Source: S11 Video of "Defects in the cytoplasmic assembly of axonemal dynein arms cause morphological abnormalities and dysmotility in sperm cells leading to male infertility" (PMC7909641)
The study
The authors examine sperm and respiratory cells from men with primary ciliary dyskinesia who carry mutations in genes for dynein axonemal assembly factors. These factors help build, in the cytoplasm, the outer and inner dynein arms, the motor complexes of cilia and flagella. They use high-speed video, immunofluorescence and electron microscopy, and compare with healthy controls.

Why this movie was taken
It is one of a set of high-speed videos of sperm from a control and several affected men. This one shows sperm of individual OP-3399, homozygous for the DNAAF4 variant c.31C>T (p.Gln11*). About 10 µl of liquefied ejaculate was filmed at 37°C on an inverted microscope with a 20x or 40x objective (which one is not stated for this movie). Single greyscale panel, no fluorescent marker described. No clock or scale bar is visible in the two frames supplied; frame interval and playback speed are not given.

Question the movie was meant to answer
How, if at all, do the flagella and the sperm of this man move?

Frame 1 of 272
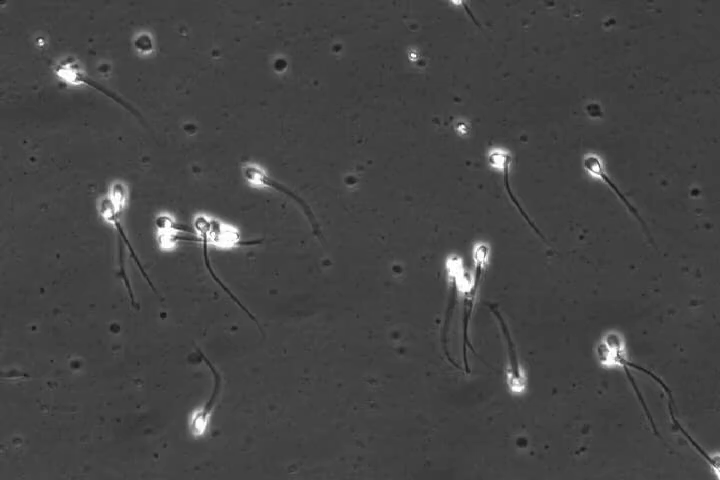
These are ejaculated human sperm, each with a DNA-carrying head, a mitochondria-wrapped midpiece and a long flagellum built around a 9+2 microtubule axoneme. Normally, outer and inner dynein arms use ATP to slide neighbouring doublets. Because doublets are anchored at the base and cross-linked, and dynein activity alternates between sides of the axoneme, sliding becomes bends that travel tailward and push the cell forward. Dyneins are large multi-subunit motors, folded and pre-assembled in the cytoplasm with chaperones and factors such as DNAAF4. This man's homozygous p.Gln11* stop comes so early that little or no functional DNAAF4 is expected, so the movie tests whether his flagella can still bend.

At this instant the cells have elongated flagella, so a tail can be built despite the variant; the faint distal ends make full length hard to judge. Most tails are straight or hold one shallow arc, without the S-shaped series of bends typical of a beating flagellum, and several sperm sit in small groups joined near their heads. Many tails trail in a similar direction, perhaps aligned by fluid drift. This fits dynein-poor, passive flagella, but one frame cannot separate immobility from a momentary pose; later frames must decide.

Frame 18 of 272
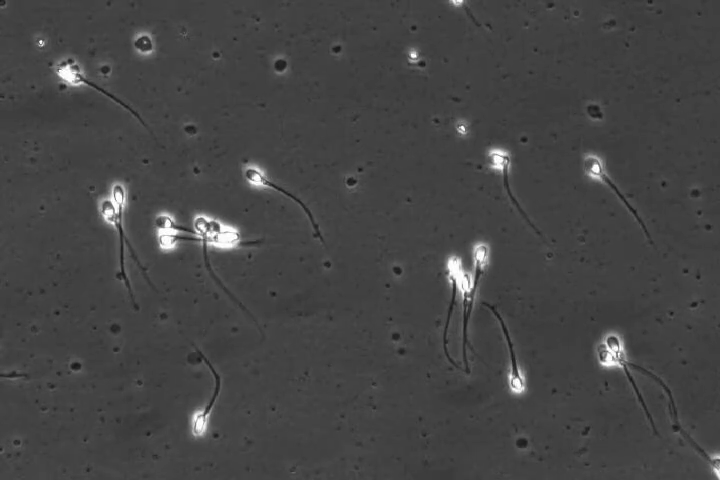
The flagella are not beating: over this stretch every sperm keeps its head position and the curve of its tail, with no bend starting at the neck or travelling tailward. Tails become crisper or fainter because the focal plane shifts, which also exposes more of some distal ends; that is not bending. Sticking to the glass could hold a head still, but a powered tail would still lash, and these do not, in single cells or in head-joined groups.

The simplest reading is that doublet sliding is not being driven, probably because few dynein arms reach the axoneme without DNAAF4. The arcs would then be resting shapes of a passive, elastic shaft. Dead or ATP-depleted sperm could look the same, and with the frame interval unknown, rare or very slow twitches remain possible. Surrounding particles also stay put, so no current is aligning the tails now; any alignment by flow would have come earlier, perhaps during loading.

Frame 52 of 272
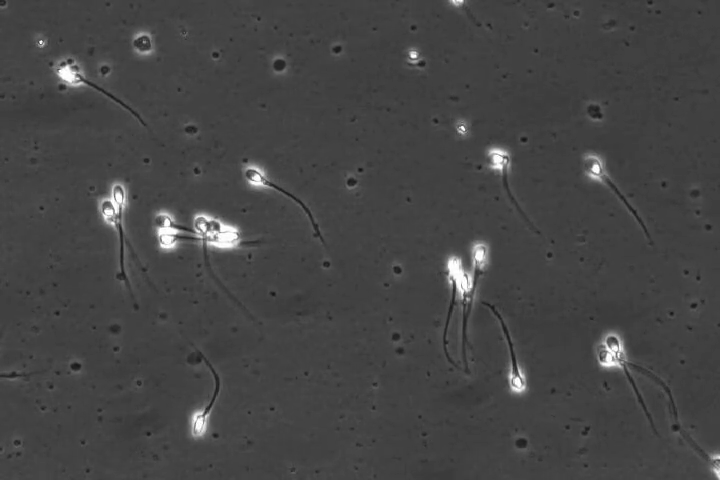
The sperm remain immotile: over these further 34 frames no flagellum beats or twitches. The most curved tails are the best test, and each keeps its single arc with no reversal and no bend passing along it. Slight changes at the faint distal ends, some fading while others become clearer, reflect small focus shifts rather than tip movement.

The uniformity is informative. Single cells and head-joined groups are equally still, suggesting a cause shared by the whole sample, as expected if missing DNAAF4 deprived every developing spermatid of assembled dynein arms. Death of the entire sample remains possible, and only a vitality test would exclude it.

The stable arcs do not by themselves show how flexible the shafts are. In other sperm, sudden ATP loss can lock attached dyneins in rigor and freeze whole wave shapes. The shallow arcs here look less like frozen waves, which weakly favours an undriven axoneme, although contact with the glass could also hold them.

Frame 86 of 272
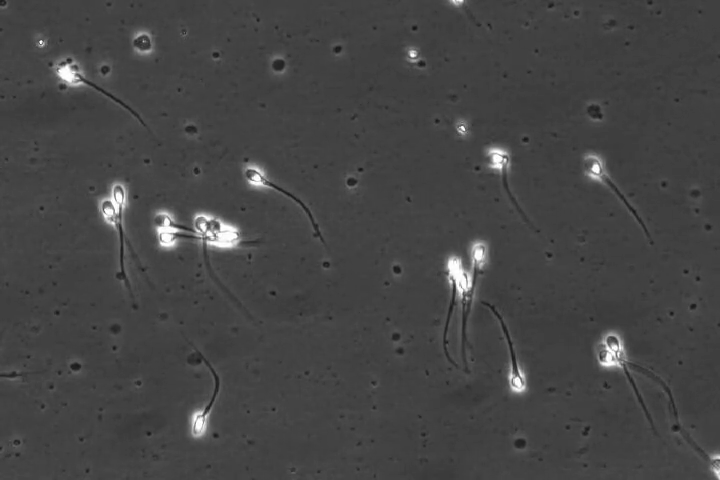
The flagella still generate no visible beat. Each tail keeps its arc, including the strongly curved tail of the isolated sperm. A few heads, clearest in one cell of the three-cell group, shift by less than a tenth of a head length while others stay in place; no bend runs along their tails, so these shifts are probably passive. Poses sampled repeatedly across these 34 frames all agree, so a normal beat that merely happened to return to the same shape is unlikely.

The completeness of the arrest hints at which motors are missing. Losing only outer arms often leaves a weaker beat, because inner arms can still slide doublets and shape bends; zebrafish sperm without outer arms still swim, with lower beat frequency and speed (PMC10139691). Seeing not even that residual bending fits a combined outer- and inner-arm defect, as reported in respiratory cilia and sperm of a man with a different DNAAF4 variant (PMC9315306). This remains an inference: the movie cannot show dynein arms, and cell death would produce the same stillness.

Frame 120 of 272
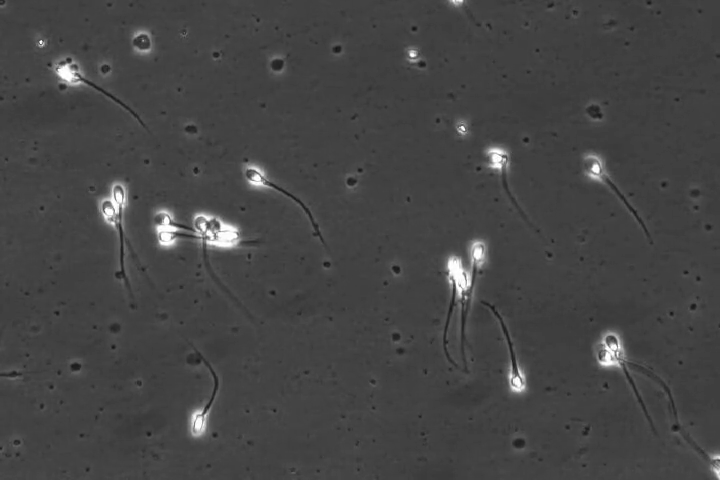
The flagella still do not beat: each tail, whether on a lone sperm or in a head-joined group, keeps its shape across these 34 frames. The only displacement is a slow, one-way creep of some cells and some particles, about a tenth of a head length or less, while neighbouring sperm and debris stay fixed. Moving the stage would shift everything equally, so weak fluid drift of loosely held objects is more likely; no tail bends as its cell creeps.

The surrounding fluid gives a second, independent test. A working flagellum pushes liquid sideways and back, so it should stir small particles near its distal end. Here the particles just beyond several tail tips hold their places, so the tails show no sign of even a weak push on the medium, although particles stuck to the glass would also stay put.

This strengthens the case for axonemes with no effective dynein drive, as expected if DNAAF4 loss blocks arm assembly. It does not separate that cause from cell death, and with the frame interval unknown, rare twitches could still be missed.

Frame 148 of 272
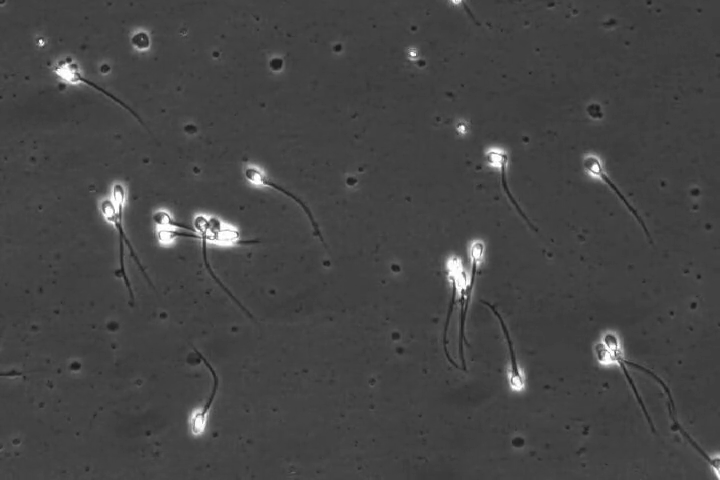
The flagella remain unpowered. Across these 28 frames no tail bends, reverses its arc or moves its head, in single sperm or in head-joined groups. A gradual focus change brings several previously blurred tails into view, including the fainter tail of one joined pair and the long tail leaving the horizontal group. Each keeps the course it had when blurred, so these are not hidden beaters.

The focus change also shows that tails lie at slightly different depths, so they are probably not all pressed flat against one glass surface. This weakens, without excluding, my earlier suggestion that glass contact holds their arcs. Stillness in tails at several depths fits a fault inside the axoneme, probably too few assembled dynein arms to slide the doublets. The sharper tails extend several head lengths, so elongation clearly proceeded despite the variant, but tip fading still prevents judging full length. Cell death remains an untested alternative.

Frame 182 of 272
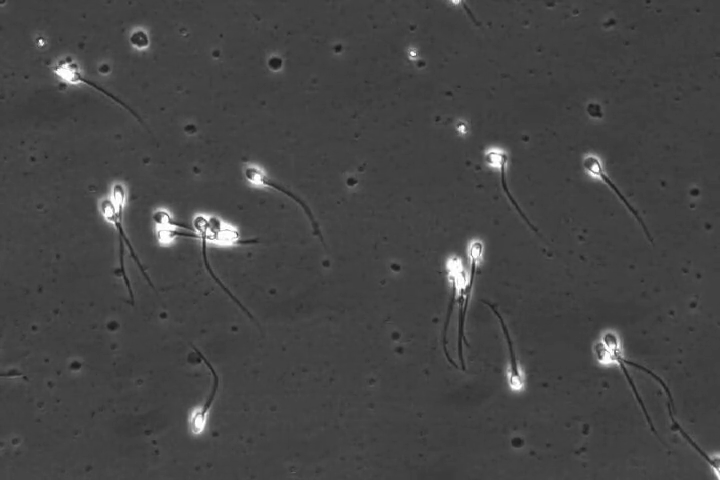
The flagella stay inactive: across these 34 frames no bend starts at a neck or travels along a tail. The creep continues selectively: one sperm of the three-cell group and some particles move on in the same direction, while the joined pair, several single sperm and other debris do not. This is neither swimming nor stage movement, and is probably weak drift of loosely held objects. Slight sharpening of some distal ends is again focus.

The joined groups add a little. In agglutinated motile sperm, beating tails usually shake or rotate the whole cluster; here no cluster shakes or turns, so these are better described as aggregates of immotile cells, probably held by passive adhesion. In the three-cell group the outlying head edges toward its neighbours, so that contact is not rigid. Two single sperm point their tails opposite to most others, which weakens my early idea that fluid drift aligned the sample.

The lack of even intermittent twitching among these sperm continues to fit axonemes without working dynein arms, the expected result of DNAAF4 loss, but viability remains untested here.

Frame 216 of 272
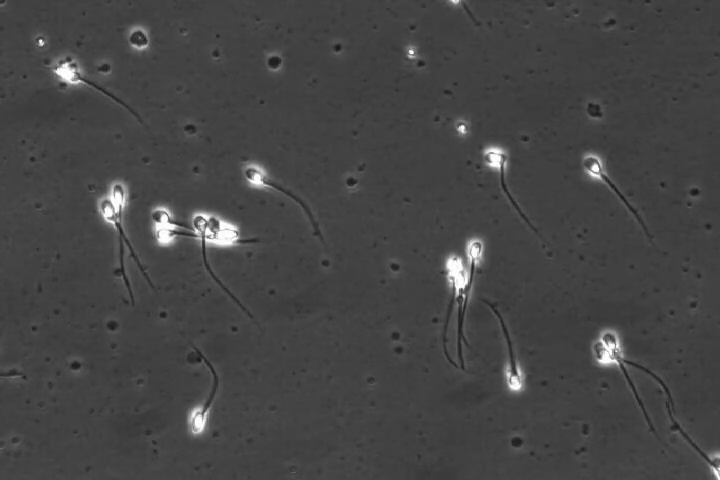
The flagella remain without drive: over these 34 frames no lone or head-joined sperm swims, twitches or sends a bend along its tail. The slight fading of some distal ends is focus again. The small offsets in the joined groups run steadily in one direction and do not alternate from side to side as beating would, so they are probably the same passive creep.

The neck region is worth a separate look, because in normal sperm each bend grows near the base before travelling tailward. One sperm has a sharp turn where its tail leaves the head. The whole cell creeps slightly, but that turn neither straightens, reverses nor moves down the tail, so it is probably a fixed neck angulation and not the start of a beat. The cells therefore seem to fail at initiating bends, not merely at propagating them, as expected if few working dynein arms slide the doublets. The stillness adds duration to the evidence but still cannot distinguish a DNAAF4-related motor defect from loss of viability.

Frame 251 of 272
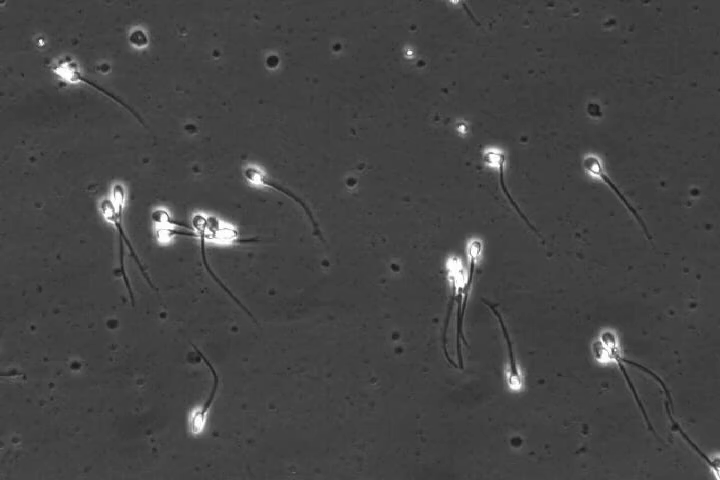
The flagella still do not beat, and a very small drift now helps show why adhesion is a poor explanation. Several sperm, including the one with the angled neck, keep moving slightly in one direction with head and tail together and the arc unchanged. A few particles drift the same way while neighbouring sperm and debris stay put. Stage movement would displace everything equally, so this is more likely weak fluid flow carrying loosely held cells.

Those sperm are probably not firmly stuck to the glass, yet they send no bend along the tail and make no headway of their own. They behave as passive, fairly stiff bodies, which fits axonemes whose doublets are not being slid, as expected if DNAAF4 loss leaves few assembled dynein arms. Drift this small says nothing about viability, so dead cells remain possible.

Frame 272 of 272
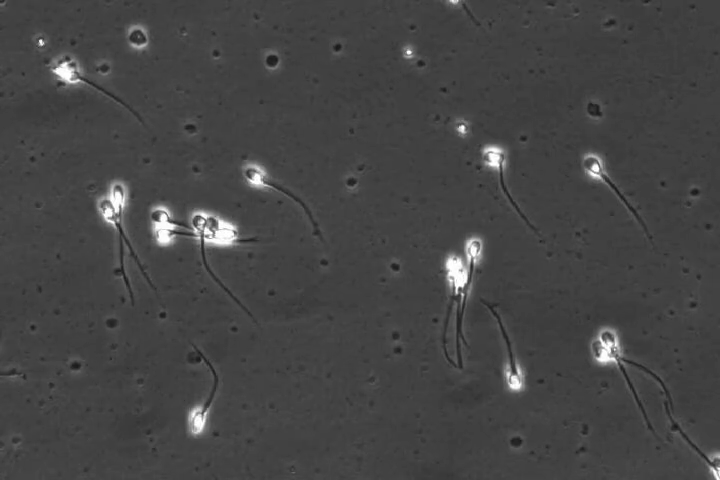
The flagella finish the recording as they began it, with no visible beat. Over these last 21 frames no sperm, alone or joined, swims or sends a bend along its tail. The abrupt turn at the distal end of one lone sperm's tail also holds its angle, so it looks like a fixed kink and not an arriving wave.

The slow creep carries on in the same direction, in the angled-neck sperm, in members of two head-joined groups and in some particles, while nearby single sperm do not move at all. Loosely held cells are therefore still being carried passively, while others are probably stuck. Both kinds have unbeating tails, so adhesion does not explain the arrest.

The movie's answer is immotility of every visible sperm. These cells elongated their tails but show no driven bending, which fits failed dynein-arm assembly without DNAAF4. Confirming that would need vitality staining to exclude death, and immunofluorescence or electron microscopy to show whether outer and inner arms are missing.

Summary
A normal sperm flagellum beats when outer and inner dynein arms use ATP to slide neighbouring axonemal doublets, and anchoring converts that sliding into bends that travel tailward. DNAAF4 helps assemble these motors in the cytoplasm before they reach the axoneme. In this man's sperm the tails had elongated, but from frame 1 to frame 272 no flagellum visibly beat and no cell swam. Tails kept their shallow arcs at frames 52, 148 and 216, and focus changes only revealed or hid their ends. No elapsed time can be given without a frame interval.

The only lasting movement was a slow, steady, one-way creep of some cells and particles while others stayed put. The fastest, one sperm of the three-cell group, moved about half a head length between frames 18 and 272, mostly relative to its neighbours, so that cluster was not rigid. Creeping cells sent no bends along their tails, so the creep is probably passive.

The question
The flagella show no active bending, and the sperm do not propel themselves. The movie answers this clearly for the visible cells: tails traced through every frame show no travelling bend, and over most of their length their rapid sideways fluctuation stays below about 1% of a head length. In the companion control movie, sperm swim and their tails bend from frame to frame. Movements smaller than that, or in blurred tips and unseen cells, cannot be excluded.

It answers the cause only partly. Complete immotility fits loss of functional dynein arms without DNAAF4, and slow creep of loosely held cells makes adhesion a poor general explanation. The same man's respiratory cilia also stand still in their companion movie, while control cilia move, so death of the semen sample alone would not explain both tissues. Another man with a different DNAAF4 variant had fully static sperm lacking markers of both arms (PMC9315306). Cell death or ATP depletion could still look identical here, and this movie gives no view of the dynein arms.

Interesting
1. Several sperm stay joined near their heads without beating. Sticky surfaces, antisperm antibodies or simple settling could hold them. I am sure of the contact, but unsure whether it is true binding; one head slowly shifted against its neighbours, so that contact at least is loose. Gentle dilution and antibody testing would help.

2. Some tails have fixed irregularities: a sharp neck turn, a distal hook, and a small dark swelling on one tail of a joined pair. These could be minor structural defects, retained cytoplasm, attached debris or ageing damage. The persistent angles are clear, but their cause is uncertain. Short, coiled and bent flagella were reported in the other DNAAF4 man (PMC9315306). Electron microscopy and morphology counts against controls would separate these.

3. Some sperm creep while keeping their arcs, and nearby cells stay fixed, so attachment probably differs between cells. The arcs may be resting curvature of undriven axonemes, but rigor or surface contact is possible. I am fairly sure of the creep, less so of the arcs' origin. Bending tails with controlled flow or a micropipette, then demembranating and adding ATP, would test stiffness and motor function. Vitality staining should come first: in a man with mutated ZMYND10, another assembly factor, and no dynein arms, 54% of his wholly immotile sperm were alive (PMC5800064).

